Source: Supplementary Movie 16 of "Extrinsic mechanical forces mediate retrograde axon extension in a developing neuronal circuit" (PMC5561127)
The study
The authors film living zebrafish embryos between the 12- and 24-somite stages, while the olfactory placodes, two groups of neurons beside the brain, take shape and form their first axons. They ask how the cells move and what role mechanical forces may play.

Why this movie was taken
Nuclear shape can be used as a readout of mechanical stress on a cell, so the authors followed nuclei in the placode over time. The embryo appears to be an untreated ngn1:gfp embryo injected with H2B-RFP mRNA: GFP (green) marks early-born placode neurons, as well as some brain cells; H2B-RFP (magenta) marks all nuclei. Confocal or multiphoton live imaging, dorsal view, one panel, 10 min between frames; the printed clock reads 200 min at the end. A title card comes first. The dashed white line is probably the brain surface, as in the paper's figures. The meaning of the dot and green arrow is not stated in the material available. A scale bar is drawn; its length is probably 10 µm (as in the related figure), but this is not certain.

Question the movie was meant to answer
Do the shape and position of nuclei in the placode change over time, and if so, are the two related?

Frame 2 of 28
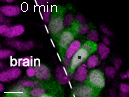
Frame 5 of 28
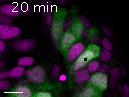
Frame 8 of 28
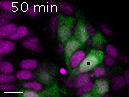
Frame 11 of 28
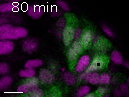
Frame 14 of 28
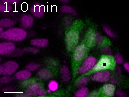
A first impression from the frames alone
Nuclear stretch comes in two episodes before lasting relaxation. Seen: the nucleus is long at 0-20 min, shorter around 50-60 min, a medial-tailed teardrop at 70-110 min, a wedge at 130-150 min and nearly round at 160-200 min. The re-stretch accompanies steady lateral movement and the last rounding accompanies slowing. Inference: load follows movement phase and local constraint as well as distance from the brain. Intermittent actomyosin pulling, a narrow passage between cells, or a process held medially could each do this. Nuclear tilt in a single plane could mimic part of it.

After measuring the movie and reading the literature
Nucleus tapers before rounding; second stretch unproven
As one young smell neuron's body moves away from the brain, its nucleus goes from long to tear-shaped to round; the claimed relax-and-restretch in the middle rests on two doubtful frames, and its cause could not be tested.

The reader saw a dotted neuron's nucleus stretch twice before rounding and proposed that load follows the phase of movement as well as distance from the brain. Two needed tests cannot be run here: 3D shape, and any measure of force or myosin. Two that could be run came out against the claim: the re-stretch does not exceed noise, and shape does not follow speed.

The overall sequence is real in this nucleus. It is about twice as long as wide at first, a teardrop with a medial tail at about 80-120 min, a wedge at 130-150 min and nearly round from 160 min. The tail is mostly nuclear signal, not leak from the green channel, though its tip is ambiguous.

The second episode is weak. Aspect ratio is 1.83 at 50-60 min and 1.84 or 1.93 at 70-110 min, depending on segmentation. A steady decline with noise easily gives such a rise, and the long axis does not lengthen. Without the 80- and 90-min frames, where the nucleus dims and neighbours blur into its tip, the rise is gone.

One control cuts the other way. The adjacent nucleus also dips and re-elongates, from 1.59 to 1.84. Averaged, the pair exceeds noise at the lowest level tried and not clearly at the higher ones, and again only with those two frames. A shift of the imaging plane or a shared squeeze of the tissue would both look like this.

Aspect ratio follows lateral position (rho -0.86). With position removed it shows no relation to speed, and after drift correction the nucleus rounds at 120-160 min while still moving.

In Movie 15, one of two dotted nuclei forms a long tail and rounds within about 20 min; the other does not. Across both movies tapering is seen in 2 of 3 dotted nuclei, and a reliable two-step stretch in none.

The paper already reports elongation then rounding, with this movie as an example. Fig. 8c shows an uncommented bump after departure, with error bars overlapping the trough. Drop-shaped cells are drawn in Fig. 2. Repeated nuclear deformation under confinement is known in zebrafish neural crest.

The cause of the taper is untested. Ablations support outside stress in general, but the gap between the two neighbouring nuclei did not behave as a narrow passage would predict, in a weak test. Re-measuring the Fig. 8c nuclei in 3D, cell by cell, would settle whether a second phase exists.

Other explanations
1) True second deformed phase, possibly shared by neighbouring cells: about 20%. For: neighbour's parallel rise, Fig. 8c bump. Against: rise depends on two doubtful frames, long axis does not lengthen, Fig. 8c error bars overlap with the preceding trough.
2) Section change or tilt explains most of the whole series, rounding included: about 15%. For: dim 80-min frame, falling area, changing neighbours. Against: gradual change over many frames; the same rounding in the paper's n = 20 average.
3) Intermittent actomyosin pulling: not testable here. Against: authors saw no obvious cortical actin or myosin enrichment in central cell bodies.
4) Narrow passage between cells: tail position fits; the gap measurement does not support it. Undecided.
5) Held medial process: the tail points into the trailing process, and drop-shaped cells with such processes are the normal form (Fig. 2). The paper finds axons not needed for lateral movement, which does not test nuclear shape. Undecided.
6) GFP bleed-through draws the tail: mostly excluded. At 110 min lateral cytoplasm reads red 41, green 106; the tail at -10 px reads red 84, green 130. The tip beyond that is ambiguous.

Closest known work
PMC5561127 (source, opened): same cells, same elongation-to-rounding, and a plotted but uncommented post-departure bump. What is left: the tapered nuclear stage, in 2 of 3 dotted nuclei, is not described.
PMC13661264 (opened, passages): nearest outside paper. Zebrafish neural crest nuclei undergo multiple deformation events per cell, caused by confinement from somites; so repeated deformation and recovery in living zebrafish is known. Differs: migrating neural crest, not placode neurons moved passively.
PMC11666240 (opened, passages): olfactory placode in laminin (sly) mutants, H2B-RFP tracking; no nuclear-shape time course in passages read.
PMC10617605, PMC11338266 (abstracts only): nuclei passing constrictions in C. elegans and in hydrogel channels.

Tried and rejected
First segmentation split the nucleus at 10 min; redone. Movie 15 automatic AR is unreliable where nuclei touch or tails are clipped, so images were used; its held final frames were discarded. Neighbour outline is itself contaminated by a tail-like object at 90-120 min, and its AR rises again at 180-190 min (1.70, 1.62) as a new nucleus appears. The gap test did not support a narrow-passage account. The frame-shared artefact test was inconclusive (p = 0.17). Brain-drift correction is noisy (about 3 px steps at 50 and 130 min); speeds are given both ways. Raw speed correlates with AR (rho 0.58-0.65) but not after position is removed. The legend gives the bar as 5 µm, which would make nuclei unusually small, so pixels are used.

